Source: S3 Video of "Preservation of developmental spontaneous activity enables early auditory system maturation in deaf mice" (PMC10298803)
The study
The authors delete connexin 26 (Cx26, gene Gjb2), a gap junction protein, from supporting cells of the mouse cochlear sensory epithelium, and study activity in the cochlea and in auditory brain centres before and after hearing begins.

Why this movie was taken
It compares neural activity in the inferior colliculus (IC, auditory midbrain) of awake, head-fixed mouse pups at postnatal day 7, before the ear canals open, with no sound stimulus. Top: control (Gjb2 fl/fl). Bottom: Cx26 cKO (Tecta-Cre;Gjb2 fl/fl). Neurons express the calcium sensor GCaMP6s, brighter when calcium rises; the blue-to-green display appears to be a colour scale for this signal (not stated). Widefield epifluorescence through a cranial window, collected at 10 Hz, played at 20 frames per second. Dashed ovals in the opening frame appear to outline the left and right IC. Scale bar 500 µm. A clock in seconds is printed, reading 119 sec in the last usable frame.

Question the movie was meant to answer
What does neural activity in the IC look like in space and time in each genotype, and do the two differ?

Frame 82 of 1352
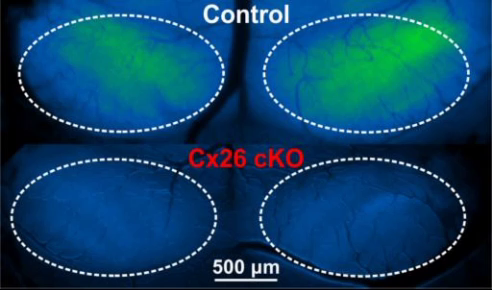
The inferior colliculus (IC) collects input from both ears through the brainstem, and its neurons lie in tonotopic order, each band matching a stretch of cochlea. At P7 the ear canals are closed, so its auditory drive must come mostly from within. In other work on pre-hearing rodents, cochlear supporting cells spontaneously release ATP. The resulting ion and water movements raise K+ around nearby inner hair cells, which depolarize and release glutamate. Auditory nerve fibres then fire in bursts that reach the IC as bands of activity, thought to help refine its circuits. Cx26 couples supporting cells and has been proposed to contribute to ATP release, so its deletion tests whether this drive survives without it.

This opening image is a fixed title still, so it locates the two IC lobes but reports no timed activity. Both control lobes show raised GCaMP6s signal in broad, roughly mirror-image oblique territories, stronger in one lobe, while both Cx26 cKO lobes are dim and nearly uniform, with a faint patch in one. That difference cannot be read as quiet neurons in the cKO, because a still hides when each image was taken, and sensor expression, window clarity or display scaling could differ between the animals. Only brief rises and falls over time can separate activity from resting fluorescence.

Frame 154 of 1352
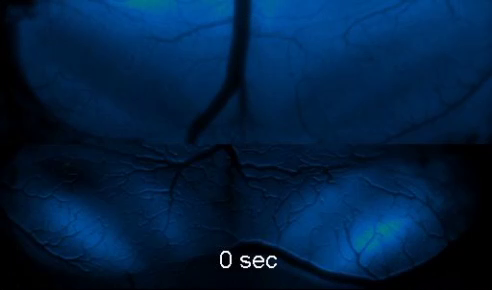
The live recording starts here, and it finds IC neurons of the Cx26 cKO pup active while the control IC is near rest. In the cKO, GCaMP6s rises in an oblique band in each lobe. The bands are roughly mirror images, and one is stronger with a bright core. This fits a burst from a restricted stretch of one cochlea, relayed through the brainstem to matching frequency bands on both sides. In other work, the stronger side usually lies opposite the active ear. If so, the pathway can still deliver patterned drive without Cx26, though one frame cannot show its source or how often it occurs.

The control lobes are dim, probably between events. The patch at their front edge may belong to neighbouring tissue such as the superior colliculus.

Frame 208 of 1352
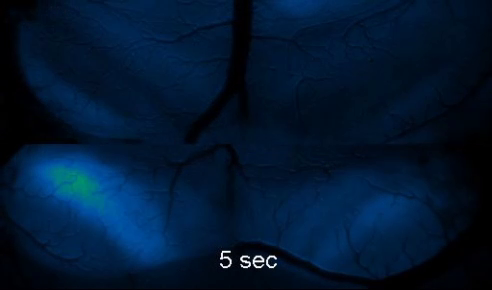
IC neurons in both genotypes fire discrete bursts here, so the GCaMP6s bands report activity rather than resting fluorescence. In the control, neurons in both lobes become active by 1 second, far more strongly in one lobe, peak near 2 seconds, and fade slowly, reaching their low only after 5 seconds. The stronger lobe has two widely spaced parallel bands, one near the midline and one along its outer rear margin. In other work, the lowest frequencies occupy a central strip of the dorsal IC and tuning rises on both sides of it (PMC6834370), and bursts before hearing form single or dual bands accordingly (PMC8079389). One cochlear burst may therefore explain both bands, though two coincident bursts could too.

In the cKO, the first bilateral event peaks near 1 second and ends by 2. A second then recruits a longer band nearer the midline, strongly in the opposite lobe, with only a faint counterpart; it peaks near 4 seconds and is now fading. The new band and switched dominance suggest a different cochlear region, probably in the other ear. Patterned bursting therefore occurs without supporting-cell Cx26, but a few events cannot compare rates or strength.

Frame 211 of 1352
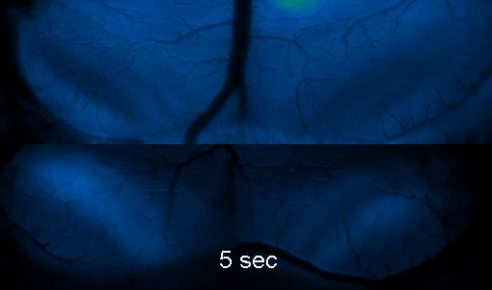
IC neurons in the Cx26 cKO are ending their second burst: over about 0.3 seconds the band loses its bright core but keeps its position and shape. It therefore fades in place rather than spreading to neighbouring frequency bands, as expected if its input has stopped. GCaMP6s releases calcium slowly, so the neurons probably stopped firing before the glow began to fade. The rounded patch in the opposite lobe barely changes, so it may be largely resting fluorescence.

The control does something different: its signal rises almost everywhere at once, across both lobes and the midline tissue, while the central oblique strips stay relatively dim. The patch at the front edge, probably superior colliculus, also brightens. A burst from one cochlear region should light discrete bands, so this is unlikely to be a typical cochlear event. The brain begins to shift and its fine vessels blur in the same instant, so the pup is probably moving. The glow could then be movement-linked activity, or resting fluorescence brightened by the change of focus. It should not be counted as an auditory burst on this evidence.

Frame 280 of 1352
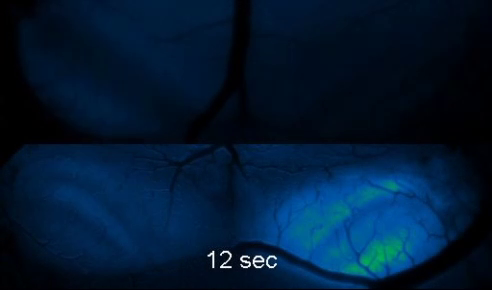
IC neurons in the Cx26 cKO go through several bursts in about 7 seconds, alternating which lobe dominates. The fading band is gone by 7 seconds; a broad, mainly one-sided rise follows near 8, then near-rest at 9. By 11 seconds bands glow in both lobes, and a second later the opposite lobe holds two bright parallel bands, one central and one at its outer rear margin. This repeats the control's double-band layout, so the tonotopic map looks similar without supporting-cell Cx26. The switching suggests that each ear generates its own bursts.

The control's widespread rise peaks between 6 and 7 seconds and includes tissue in front of and behind the IC. Through this peak the brain is displaced by some 20 µm and its fine vessels blur, and both recover as the glow falls after 7.5 seconds. The pup therefore probably moved, and focus change, movement-linked activity or both could produce the glow; it cannot be read as simple neural recruitment. A discrete oblique band in one lobe stands out from 6 seconds and outlasts the glow at 8, probably a cochlear burst overlapping it. The control then stays near rest, with only a faint outer rise at 12.

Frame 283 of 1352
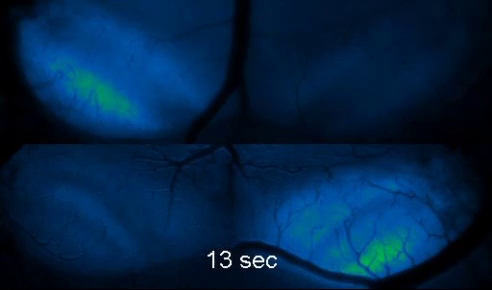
IC neurons in the control pup fire a strong burst, with most of the GCaMP6s rise occurring within about 0.3 seconds. At this time resolution the signal comes up along the whole length of an oblique band near the outer rear margin rather than travelling from one end. That fits neurons of similar frequency tuning being driven together by a shared volley from one cochlear region. A weaker, broader rise toward the midline may be the band's partner, blurred by scattered light and out-of-focus neuropil. The opposite lobe brightens only faintly, consistent with mainly one ear driving the event. The faint outer rise noted at 12 seconds was probably the start of this burst.

In the Cx26 cKO, the double-band event goes on unevenly rather than simply ending. The central band loses much of its bright core while the outer rear band holds or still brightens slightly. Input to the outer band may be lasting longer, or a second volley may be reaching it. The pups are separate animals, so the overlap in timing has no meaning.

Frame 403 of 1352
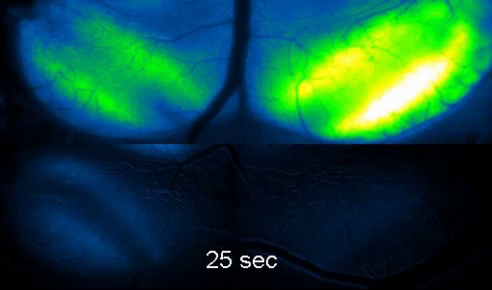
IC neurons in the control pup produce their largest event so far: by 25 seconds, mirror-image double bands glow in both lobes, with the outer rear band of the dominant lobe at the top of the display scale. It builds in two steps, a strong double band in that lobe at 23 seconds, a partial dip, then the bilateral peak, so a second volley probably arrived before the first had decayed. Tissue in front of the IC brightens too, so scattered light or widespread activity may add to it.

Before this, dominance alternates between lobes. At 15 and 19 seconds, neurons in one lobe form a single long band lying between the positions of its later pair. In other work, the lowest tones lie in a central strip flanked by rising frequencies on both sides (PMC6834370). The single bands therefore probably report bursts nearer the cochlear apex, and the repeated pairing favours one burst per double band.

In the cKO, the burst already under way gains strength near 13.6 seconds, mostly in its outer rear band, and then fades. A narrow arc lights the opposite lobe at 15 seconds, then only weak bands appear, with a faint pair at 25. Bursting persists without Cx26, but this quieter stretch cannot establish a deficit.

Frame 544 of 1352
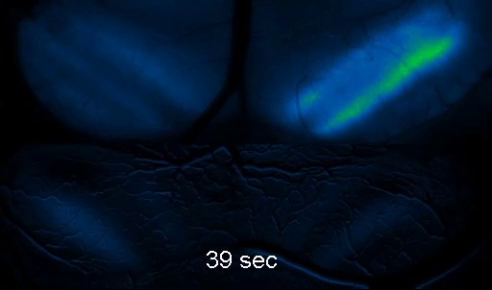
IC neurons in the control pup pass through an unusually widespread event, then return to restricted bursts. Tissue in front of the IC, probably superior colliculus, brightens steadily from 28 to 32 seconds while the lobes show only modest bands, so it leads the event; waves of retinal activity, which reach the superior colliculus at this age in other work (PMC8079389), or arousal could drive it. Both lobes then surge, and near 34 seconds they saturate the display together with the front tissue, the largest event so far. By 36 to 37 seconds the front tissue has dimmed much further than the mirror-image double bands, which suggests cochlear bursts overlapping the broad activity. At 39 seconds a narrow band dominates the opposite lobe, with a weaker partner close beside it. This tighter spacing supports pairs that separate as frequency rises, and suggests a more apical source than the widely spaced pair at 25 seconds.

The Cx26 cKO keeps similar patterning: a one-sided outer band at 26 seconds, weaker bands near 29 to 30, near-rest at 32, narrow mirror-image arcs at 34, then a strong bilateral burst at 36 that has mostly faded by 39. Its IC is thus still driven from several tonotopic places. Its GCaMP6s peaks look lower here, but sensor expression and the control's widespread event confound that comparison.

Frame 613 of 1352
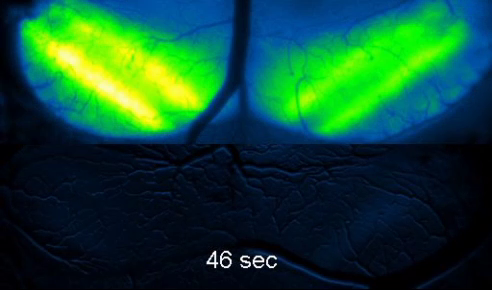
IC neurons in the control pup fire another strong bilateral event after a run of smaller bursts, though it stays below the saturating event of 34 seconds. Near 40 seconds single bands glow in both lobes, and a second later neurons at the outer rear margin of one lobe are active while the other is almost at rest. By 43 seconds the lobes differ: one holds a single narrow band, the other a broader, more complex pattern, so both ears are probably bursting at once. After a low at 44 to 45, mirror-image double bands light both lobes at 46. The pair in the dominant lobe flanks the place where its single band lay, which again fits bands separating as frequency rises. Surrounding tissue also brightens, so scattered light or widespread activity probably adds to the peak.

In the Cx26 cKO, bilateral bands at 40 to 41 seconds strengthen to a peak at 42, when a broad band fills much of one lobe with a narrower partner opposite. The midline tissue brightens with them, and after the bands fade a diffuse glow lingers until about 44 seconds. Activity outside the bands thus occurs in this pup too, although part of the glow may be scattered light. Its quiet at 46 is one pause, not evidence of lost drive.

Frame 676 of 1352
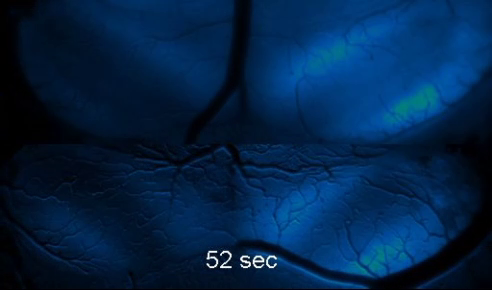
IC neurons in the control pup pass from a cochlear-type burst into another widespread event. The double bands first switch dominance between lobes, suggesting that the second ear joins in. By 48 seconds GCaMP6s is near the top of the scale across both lobes and the tissue in front, so broad, probably non-auditory activity again adds to the drive. Mirror-image strips near the midline are brightest and keep their place as the glow falls, so a bilateral, probably basal burst lies within it. As that fades, one lobe keeps a widely spaced double band at 50 to 51 seconds, dimming through 52. The wider spacing suggests a more basal, higher-frequency cochlear source than the 46-second pair.

In the Cx26 cKO, a small burst lights mainly one outer band at 48 seconds. Two seconds later neurons in both lobes form widely separated double bands, clearly stronger in the opposite lobe; the weaker side fades first and is nearly gone at 52, when the stronger side is still near half its peak. Strong, patterned drive, probably from a more basal region, thus reaches the IC without Cx26. Its bright core also weakens the earlier impression of lower cKO peaks.

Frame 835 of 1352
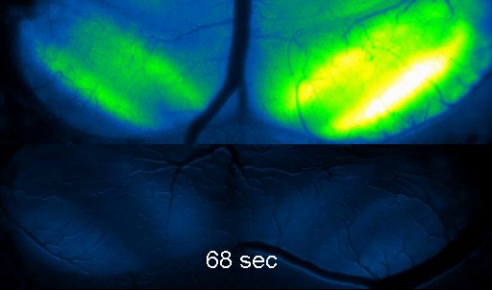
IC neurons in the control pup climb from near-rest to one of their strongest events. At 55 seconds GCaMP6s is almost at rest; a single narrow band then lights each lobe near 56, and closely spaced, mirror-image pairs follow by 60. At 62 seconds one lobe carries one narrow band alone, bright toward its outer front end. These single, narrow bands probably report confined bursts near the cochlear apex. At 65 to 66 seconds one lobe dominates while tissue in front brightens, then by 68 the other lobe takes over, its outer rear band saturating the display. This switch suggests successive bursts in opposite ears, probably with widespread activity added.

Cx26 cKO neurons form a strong, closely spaced pair of arcs in one lobe at 58 seconds, and at 62 a single narrow arc in each lobe, almost equal and lying between the positions of the earlier pair. The source probably shifted toward the apex between the two bursts. At 64 seconds neurons fire this pup's strongest burst so far: most of one lobe becomes active, with two broad, widely spaced bands and a weak patch near the midline opposite, suggesting a more basal source heard mainly through one ear. Weaker bands light the other lobe at 67 and only faint ones remain at 68, so the contrast there compares a peak with a pause.

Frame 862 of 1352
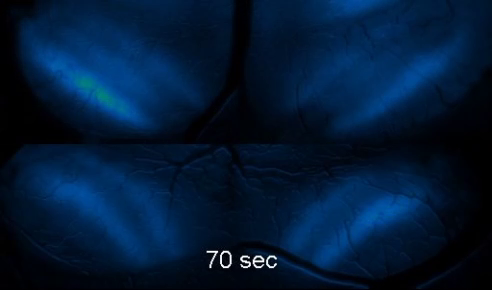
IC neurons in the control pup end their large event in stages rather than simply falling silent. As the saturated lobe fades, the opposite lobe's outer rear band strengthens, peaking between 69 and 70 seconds and taking over dominance, while the first lobe's decay pauses. A second volley therefore probably arrived during the decay, perhaps from the other ear. The bands keep their positions, suggesting a similar tonotopic place. Central and outer bands then decline nearly in proportion, so the outer ones stay visible longer mainly because they started brighter; this argues for one shared input ending rather than separate fates for the two bands. Tissue in front dims alongside.

Cx26 cKO neurons are near rest until about 70 seconds, apart from a faint arc in one lobe at 69. Mirror-image arcs then rise in both lobes within about half a second, each with a fainter partner nearer the midline. The near-balanced, closely spaced pairs probably report a relatively apical source. This abrupt shared onset shows that synchronous bilateral drive still reaches the IC without supporting-cell Cx26, though the burst may still be building.

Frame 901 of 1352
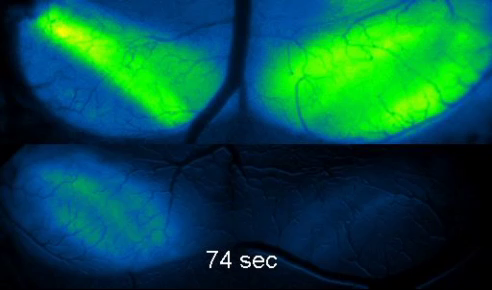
IC neurons in the control pup go from near-rest at 71 seconds to two bursts in one place within about 3 seconds. A single long band fires in one lobe at 72, with only faint bands opposite, and fades by 73. It returns stronger at 74 in the same place, while the opposite lobe forms a widely spaced pair. The repeat suggests that one probably apical cochlear region fired twice. The mismatched lobes suggest that the other ear joined from a more basal place. Over about 0.6 seconds GCaMP6s then fills most of the paired lobe and spreads toward the midline in the other. More inputs or widespread activity may be recruited, although scattered light blurs the bands.

In the Cx26 cKO, the mirror-image arcs were indeed still building: they are bright and nearly equal at 71, then one side fades faster, so input to the other may have lasted longer. After near-rest at 73, neurons across much of one lobe become active, with only a faint rise opposite, suggesting a mainly one-ear burst. Without supporting-cell Cx26, bilateral and one-sided events still alternate within seconds.

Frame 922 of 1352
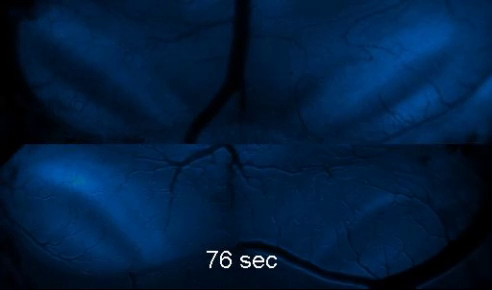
IC neurons in both pups finish their bursts and fade to roughly a third of their peaks by nearly 77 seconds. In the control, the fill toward the midline and the long band of one lobe dim in step, each falling to about a quarter of its peak. Scattered light from the band could therefore account for much of that fill, and nothing in the decay requires a separate widespread source. The other lobe changes shape as it fades: its part near the midline dims most, leaving a central band and an outer rear band. The central band may be residual calcium or a later, more apical input to that lobe.

In the Cx26 cKO, neurons first become more active, peaking near 75 seconds across most of one lobe. The fill then proves to be two broad bands with a dimmer strip between them, so even this large burst keeps tonotopic structure without supporting-cell Cx26. The opposite lobe shows only a faint narrow arc, consistent with mainly one-ear drive. A weak glow remains at one end of the stronger lobe's central band, which could be residual calcium or the start of another burst.

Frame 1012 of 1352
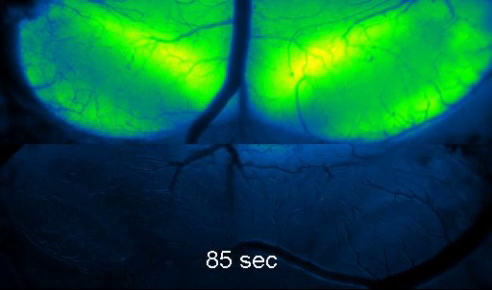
IC neurons in the Cx26 cKO fire a rapid series of bursts while the control stays mostly quiet, then the two reverse. The cKO's faint glow at 76 seconds was probably residual calcium, because the next burst, at 78, lights a different place: a strong outer rear band with a weak, distant partner near the midline. That spacing suggests a relatively basal cochlear source. It fades by 79, and near 80.5 a pair fires in the same lobe with its outer band slightly nearer the midline. That band then moves inward while still bright, ending about 0.13 mm from the place of the 78-second burst. The active cochlear region probably shifted or spread toward the apex. By 82 the opposite lobe dominates, suggesting that the other ear has taken over. Repeated strong drive thus survives without supporting-cell Cx26. As the lobes dim, tissue at the front edge brightens, probably separate superior colliculus activity.

Control neurons fire one modest band in one lobe near 77 seconds, then weak, closely spaced bands in the other near 80, and a broad rise in the first at 84 to 85. About a second later, both lobes and the tissue in front glow strongly. Mirror-image bands near the midline and outer margin still stand out, so bilateral, probably basal cochlear drive may coincide with widespread activity.

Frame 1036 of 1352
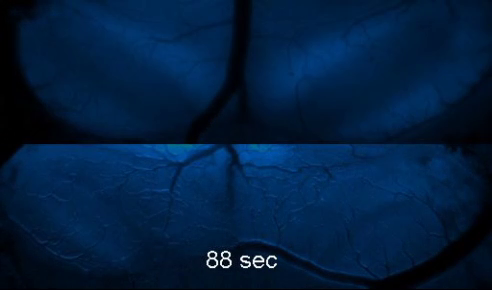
IC neurons in the control pup peak near 86 seconds and are almost at rest by 88. Mirror-image bands near the midline and outer margin keep their positions throughout and leave faint traces at the end, probably residual calcium. The bands, the tissue between them and the tissue in front of the IC all dim nearly in proportion, each reaching about half its peak a little over a second later. This common decay fits one synchronous drive that stops for the whole region, with scattered light joining the bands; it gives no sign that the broad component ends first, so widespread activity here rests only on the brightening of tissue outside the IC.

Cx26 cKO neurons produce only a weak, broad rise in one lobe near 86 seconds. It then flattens into a faint glow across both lobes, while front-edge tissue on both sides of the midline, probably superior colliculus, stays brighter. Bright edges appear along the vessels as the glow grows, so the brain has shifted slightly and movement may contribute. This glow should not be counted as a cochlear burst.

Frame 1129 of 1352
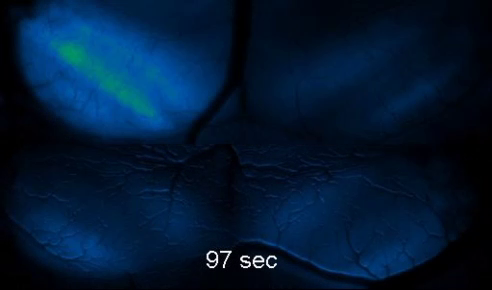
IC neurons in the control pup switch between tonotopic places within seconds. After near-complete rest at 91 seconds, a narrow band fires in each lobe from 92 to 93, far stronger in one, suggesting a confined, probably apical source heard mainly through one ear. It has nearly faded by 94. By 96 the opposite lobe holds a strong, widely spaced pair, which then fades. Near 97.5 seconds a new burst begins in that lobe: a long band, with a weaker rise beside it, glows between the two former positions. That lobe probably received a basal burst and then a more apical one from the same ear, although activity spreading along the cochlea could also explain the shift.

In the Cx26 cKO, the diffuse glow peaks near 89 seconds and fades by 91. The bright vessel edges outlast it, so the small brain shift alone does not explain the glow, and front-edge activity may have spread or scattered into the lobes. Nearly balanced mirror-image arcs follow at 92, then rest at 94. By 97, weak, widely spaced pairs appear in both lobes, stronger in one, so different frequency regions are still driven without supporting-cell Cx26.

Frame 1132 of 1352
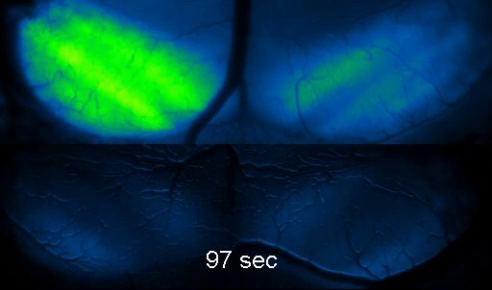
IC neurons in the control pup are recruited almost together across both lobes, the signal nearly doubling in one and more than tripling in the other within about 0.3 seconds. The long band in the dominant lobe keeps its place as the brightest ridge, while a parallel band nearer the midline joins it and the tissue around both fills in. The opposite lobe, holding only faint bands before, lights a similar, weaker pair. Such a sudden two-sided rise suggests a strong synchronous volley, from one ear relayed to both sides or from both ears at once, rather than slow spread between frequency bands. The modest brightening in front of the IC allows for scattered light or widespread activity, but the brain does not shift, so movement is an unlikely cause. With a partner, the long band probably belongs to a pair with moderate spacing rather than to the extreme apex.

The Cx26 cKO's weak pairs barely change, so this brief contrast reflects event timing, not genotype.

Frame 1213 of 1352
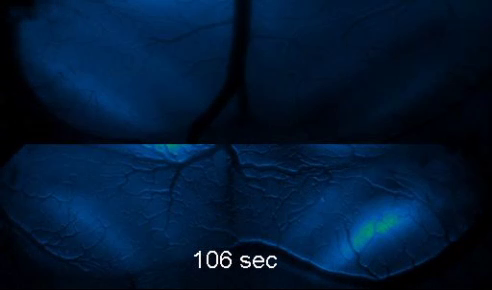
IC neurons in the control pup complete one bilateral burst and fire another before returning almost to rest by 106 seconds. Mirror-image pairs peak near 99 seconds. At 100 to 101 the bands are dimming while tissue in front brightens to its own later peak, so this broad component lags the bands and cannot be only their scattered light. After a dip at 102, with the front tissue still glowing, the same lobe dominates again, but its brightest band now lies farther toward the outer rear and its pair is more widely spaced. The same ear probably burst again from a more basal region. The weaker lobe fades first, from 104.

In the Cx26 cKO, a faint glow near 99 gives way to rest near 101, then a narrow arc fires in one lobe with a weak mirror partner. By 104 GCaMP6s is higher and broader, and the opposite lobe has joined more strongly, so a second volley was probably added to the first. Strong, place-specific drive thus continues without supporting-cell Cx26. As it fades, front-edge tissue near the midline, probably superior colliculus, stays bright, so its activity is probably separate.

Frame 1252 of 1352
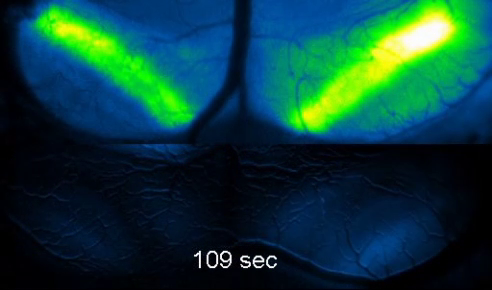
IC neurons in the control pup go from near-rest at 107 seconds to a strong bilateral burst confined to one long, mirror-image band per lobe. Neurons along the whole band are active by 108, much more strongly in one lobe. The single bands suggest a probably apical, low-frequency cochlear source heard mainly through one ear. GCaMP6s then nearly levels off before climbing again by 109, when the weaker lobe catches up considerably and tissue flanking the dominant band fills in. A second volley probably reached the same tonotopic place, from the same ear firing harder or the other ear joining. The outer front end of the dominant band saturates the display, so neurons of similar tuning may differ in input or sensor level.

In the Cx26 cKO, the burst loses its bright core by 107 and reaches near-rest at 108, as front-edge tissue also dims. A faint rise in the same lobe at 109 may start another burst. The contrast now again compares a peak with a pause.

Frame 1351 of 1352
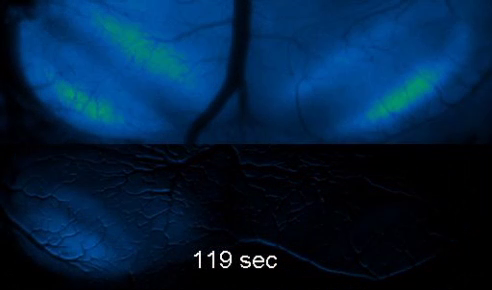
IC neurons in both pups fire strong bilateral bursts, and the control ends the recording with a new one probably starting. In the control, the single bands give way by 111 seconds to a broad fill of the dominant lobe with a bright outer rear band, suggesting a more basal source plus widespread activity. After a dip at 113, one lobe fires first and both are active by 115. By 116 they hold similarly strong, widely spaced pairs, which fade by 118. Weak pairs then rise in similar places at 119.

In the Cx26 cKO, the faint rise at 109 seconds stays small. By 113, widely spaced pairs light both lobes, strongest in one. Near 114 the opposite lobe takes over with a strong arc, and at 115 the first lobe answers with a long band lying between its former pair, suggesting a more apical volley. That band dims near 116 and flares again in the same place at 117 while the opposite lobe fades, so the same cochlear region probably fired twice. At 119 only a weak rise at its outer rear margin remains. Supporting-cell Cx26 is therefore not required for patterned IC bursting, but equal rates or amplitudes would need counts across animals.

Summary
Before hearing begins, IC neurons fire in bursts without sound. Other work traces such bursts to cochlear supporting cells, whose ATP release excites inner hair cells and then auditory nerve fibres. In this movie, GCaMP6s signals usually rise in about a second or two and fall by half in a similar time. They form oblique bands, often mirrored in both lobes, with near-rest between many events.

In the control, neurons burst in one lobe at 13 seconds and in double bands on both sides at 25, 46, 68 and 116. Dominance switches between lobes, as at 68 to 69. Broader activity that includes tissue in front of the IC accompanies some events, near 34, 48, 86 and 101 seconds. The broad rise near 6 to 7 seconds coincides with a brain movement.

In the Cx26 cKO, neurons also form bands: a double band at 12 to 14 seconds, strong bilateral events at 36, 50 and 113, the pup's strongest burst at 64, narrow mirrored arcs at 62 and close pairs at 71, and outer bands at 78 and 81. Cochlear origin is inferred, since neither ear was recorded or silenced. The companion movie S1 supports it by showing calcium events in supporting cells and hair cells of an excised Cx26 cKO cochlea.

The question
In both genotypes, IC neurons fire discrete, repeated bursts in tonotopic-like bands, on one or both sides, with changing dominance. Frame 283 shows this in both pups at once. A simple peak count finds about 24 and 21 bursts in the control's two lobes and 24 and 13 in the cKO's over two minutes. The control's strongest events are brighter and more widespread: they reach the top of the display in both lobes at 34 and 48 seconds, which the cKO never does. Single frames mislead, because frame 835 sets a control peak against a cKO pause. Frame 82 is a title still and cannot count as timed evidence.

The movie answers the question partly. Supporting-cell Cx26 is clearly not required for patterned bursting. No qualitative loss is evident, but one pup per genotype, without normalised signals, cannot establish equal or different rate, amplitude or spatial extent. In other work, connexin-deficient mice lacking ATP-dependent supporting-cell signalling still have inner hair cells that fire on their own (PMC5242392), so persistence could reflect surviving supporting-cell release or intrinsic hair-cell firing.

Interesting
1. Band spacing varies between events, from one long band (15, 109 seconds) to pairs about 0.35 mm apart (46) and over 0.7 mm apart (2, 86). Bursts probably arise at different cochlear places, with wider pairs more basal, because low frequencies occupy a central strip flanked by higher ones (PMC6834370). I am confident of the variation and fairly confident of the cause. Mapping the same IC with tones after hearing onset, or stimulating set cochlear positions, would test it.

2. Broad activity overlaps the bands but sometimes has its own timing: front tissue leads the lobes near 30 seconds, dims before the bands near 36, and lags them near 101. At 76 and 86 it simply decays in step with them. It may be retinal-wave activity in the superior colliculus, or arousal- or movement-related input. Confidence is moderate, because scattered light can mimic it, and the glow at 6 to 7 seconds tracks a movement. Muscle recording, a calcium-insensitive reference signal and removal of the eyes' or ears' input would separate these.

3. Successive bursts can reuse the same place within about 3 seconds (control 72 and 74; cKO 115 and 117), yet others shift: the cKO band of 78 seconds returns near 81 about 0.13 mm closer to the midline. One cochlear region may recover quickly, neighbouring regions may fire in turn, or central circuits may re-excite the band. Confidence is low on the cause. Simultaneous cochlear and IC imaging, or silencing one ear, would distinguish these.

